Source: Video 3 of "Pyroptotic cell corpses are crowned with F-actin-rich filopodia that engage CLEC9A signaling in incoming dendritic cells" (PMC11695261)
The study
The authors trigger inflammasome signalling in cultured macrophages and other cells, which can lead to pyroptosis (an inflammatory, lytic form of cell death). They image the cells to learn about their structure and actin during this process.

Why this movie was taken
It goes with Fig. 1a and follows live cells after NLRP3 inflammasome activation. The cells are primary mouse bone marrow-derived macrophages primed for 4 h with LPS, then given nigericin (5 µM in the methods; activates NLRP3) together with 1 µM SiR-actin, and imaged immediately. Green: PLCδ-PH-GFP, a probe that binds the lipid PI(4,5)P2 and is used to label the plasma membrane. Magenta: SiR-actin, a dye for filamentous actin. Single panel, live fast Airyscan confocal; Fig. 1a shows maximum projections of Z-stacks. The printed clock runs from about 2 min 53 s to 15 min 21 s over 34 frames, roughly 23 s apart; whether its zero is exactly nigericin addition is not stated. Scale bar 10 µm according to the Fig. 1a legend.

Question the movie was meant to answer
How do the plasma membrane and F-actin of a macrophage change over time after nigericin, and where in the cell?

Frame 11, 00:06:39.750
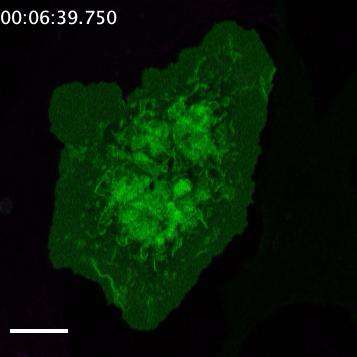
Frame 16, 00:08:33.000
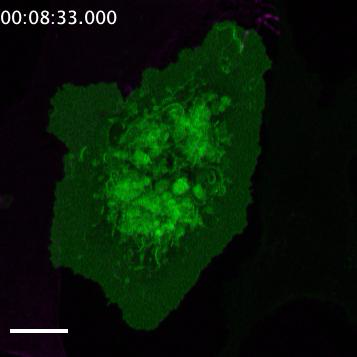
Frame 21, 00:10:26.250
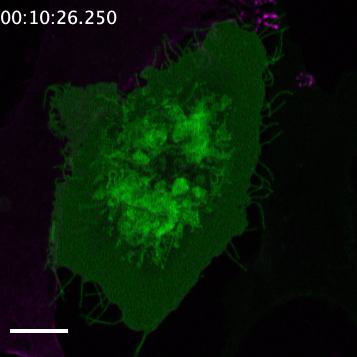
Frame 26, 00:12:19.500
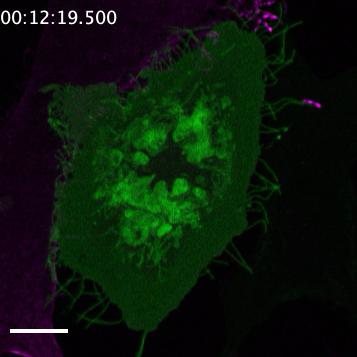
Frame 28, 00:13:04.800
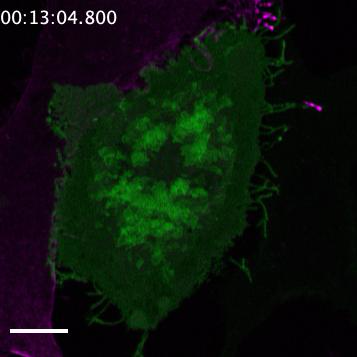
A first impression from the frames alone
A near-synchronous burst of filopodia starts minutes before the membrane barrier fails. Seen: between 8:55 and 9:18 the margin goes from nearly smooth to spiky on several sides at once. The spikes lengthen to several micrometres by 10:26, while the last upper-tip ruffle disappears. Probe loss and SiR-actin entry begin only around 13:04-13:27, so the filopodia form while the cell still excludes dye. The old margin barely pulls back, so most are not retraction fibres. Known: competition for actin monomers means losing Arp2/3 networks can favour formin or Ena/VASP bundles. Inference: a cell-wide switch acting within one frame interval (K+ loss, pH fall, Ca2+ entry or first sublytic pores) releases actin and capping control everywhere, so the actin that survives on the corpse was built by a still-living cell. The background does not mention this timing.

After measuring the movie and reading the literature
Dying macrophages sprout spikes minutes before they burst
Within about 45 seconds, most of this nigericin-treated macrophage's edge sprouted thin spikes that kept growing for about four minutes until the cell burst, which the source paper already reports and attributes to calcium entering through gasdermin pores.

A macrophage given nigericin first ruffles, then goes smooth, then sprouts thin spikes over most of its margin, and only later bursts. Spikes counted just outside the margin go from none at 8:33 to five at 8:55 and 28 at 9:18, ending near 44; fourteen of eighteen margin segments first show one in frames 17-18, far more clustered than evenly spread onsets would give. One spike grows at about 3 µm per minute and the farthest tips reach 8 µm. The body neither shrinks nor, beyond slight local shifts, pulls back. Probe loss and SiR-actin gain begin about four minutes later.

Three results narrow the reader's account. First, synchrony is seen in one of the two cells I could measure around the edge. Video 4's cell, given cytosolic LPS, was already spiny and gained spikes in two waves over tens of frames, unequally by quadrant. Second, ruffles do not stop when spikes start: they are half gone by frame 11, some 2.5 minutes earlier, so a single switch acting within one frame is not supported. Third, 'still excludes dye' holds only for SiR-actin, which the authors say barely enters intact cells when added acutely. The paper places LifeAct projections shortly after SYTOX uptake; in the one Video 1 cell I measured, edge spikes begin one or two frames before the steep SYTOX rise, over a slow creep. Whether pores were open when spikes began is therefore not settled by these movies.

The source paper reports the main event. Its abstract says filopodia erupt minutes before rupture, and Fig. 1a shows this same cell with stages named ruffling, ruffles cease, projections nucleate, projections extend, and rupture. It also supplies the cause from other cells: filopodia need caspase-1 and gasdermin D, are abolished by EGTA without affecting lysis, do not need NINJ1, and follow Ca2+ uptake. Cleaved gasdermin D is present by 10 minutes, while lysis is still low. Direct K+ or pH effects are disfavoured, since nigericin-treated gasdermin-deficient cells lack the filopodia. Actin release from Arp2/3 networks and an INF2-type actin reset (PMC5140269) are untested; my own attempt to measure a nuclear actin rim did not confirm one.

What is left beyond the paper is timing detail from one cell, which did not repeat in the other. The finding is real, broadly well read, already published, and of low further interest.

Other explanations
1) Actin-monomer competition after Arp2/3 loss. For: ruffles fall first; Arp3 deletion promotes filopodia (PMC7882613, abstract only). Against: the fall precedes spikes by about 2.5 min, so it is not one simultaneous release. Untested; 0.3 as a contributor, 0.05 as sole cause. 
2) Direct K+ loss or pH fall from nigericin. For: could explain ruffle decay. Against: nigericin-treated Gsdmd-/- cells lack the filopodia and GSDMD-NT alone induces them. 0.05 for spikes; untested for ruffles. 
3) Retraction fibres. Against: tips advance up to 8 µm from a nearly static edge. For: 90th-percentile margin shift of about 0.7 µm, enough for a few stubs only. 0.02. 
4) Focus shift revealing old spikes. Against: tips lengthen frame by frame. 0.02. 
5) INF2-type calcium-mediated actin reset (PMC5140269), a possible route downstream of Ca2+. By eye one Video 1 cell loses cortical puncta and gains a nuclear rim at frames 46-50, but my rim measurement found no rise there (ratio 1.16-1.23) and later rises are contaminated by SYTOX. Cannot tell.

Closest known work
PMC11695261 (opened): nearest; the same cell, same order, with mechanism. Left as new: only the timing numbers (14 of 18 margin segments within two frames; ruffle half-decay about 2.5 min earlier), in one cell. PMC5140269 (opened, passages): Ca2+ influx resets actin cell-wide, cortex falling within about a minute, with protrusions afterwards; reversible, non-pyroptotic, not filopodial. PMC7882613 (not opened, abstract opening only): Arp3 deletion abolishes ruffling and raises filopodia and FMNL2/3, by gene deletion rather than within minutes. PMC8748731 (not opened, abstract opening only): gasdermin pores open and close over tens of seconds.

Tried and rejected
Automatic onset per segment gave frames 2-8 for most segments because the reference outline came from frames 13-16 and the cell was larger earlier; the printed counts from frame 14 on were used instead. LifeAct nuclear-rim test of actin reset: rejected for SYTOX bleed and a fixed nuclear mask, and it did not confirm the rim seen by eye. Video 1 gap measurement is one edge stretch shared with a neighbour whose margin retreats, so it is weak. Synchrony as a general feature: rejected after Video 4. Body segmentation fails after frame 28.

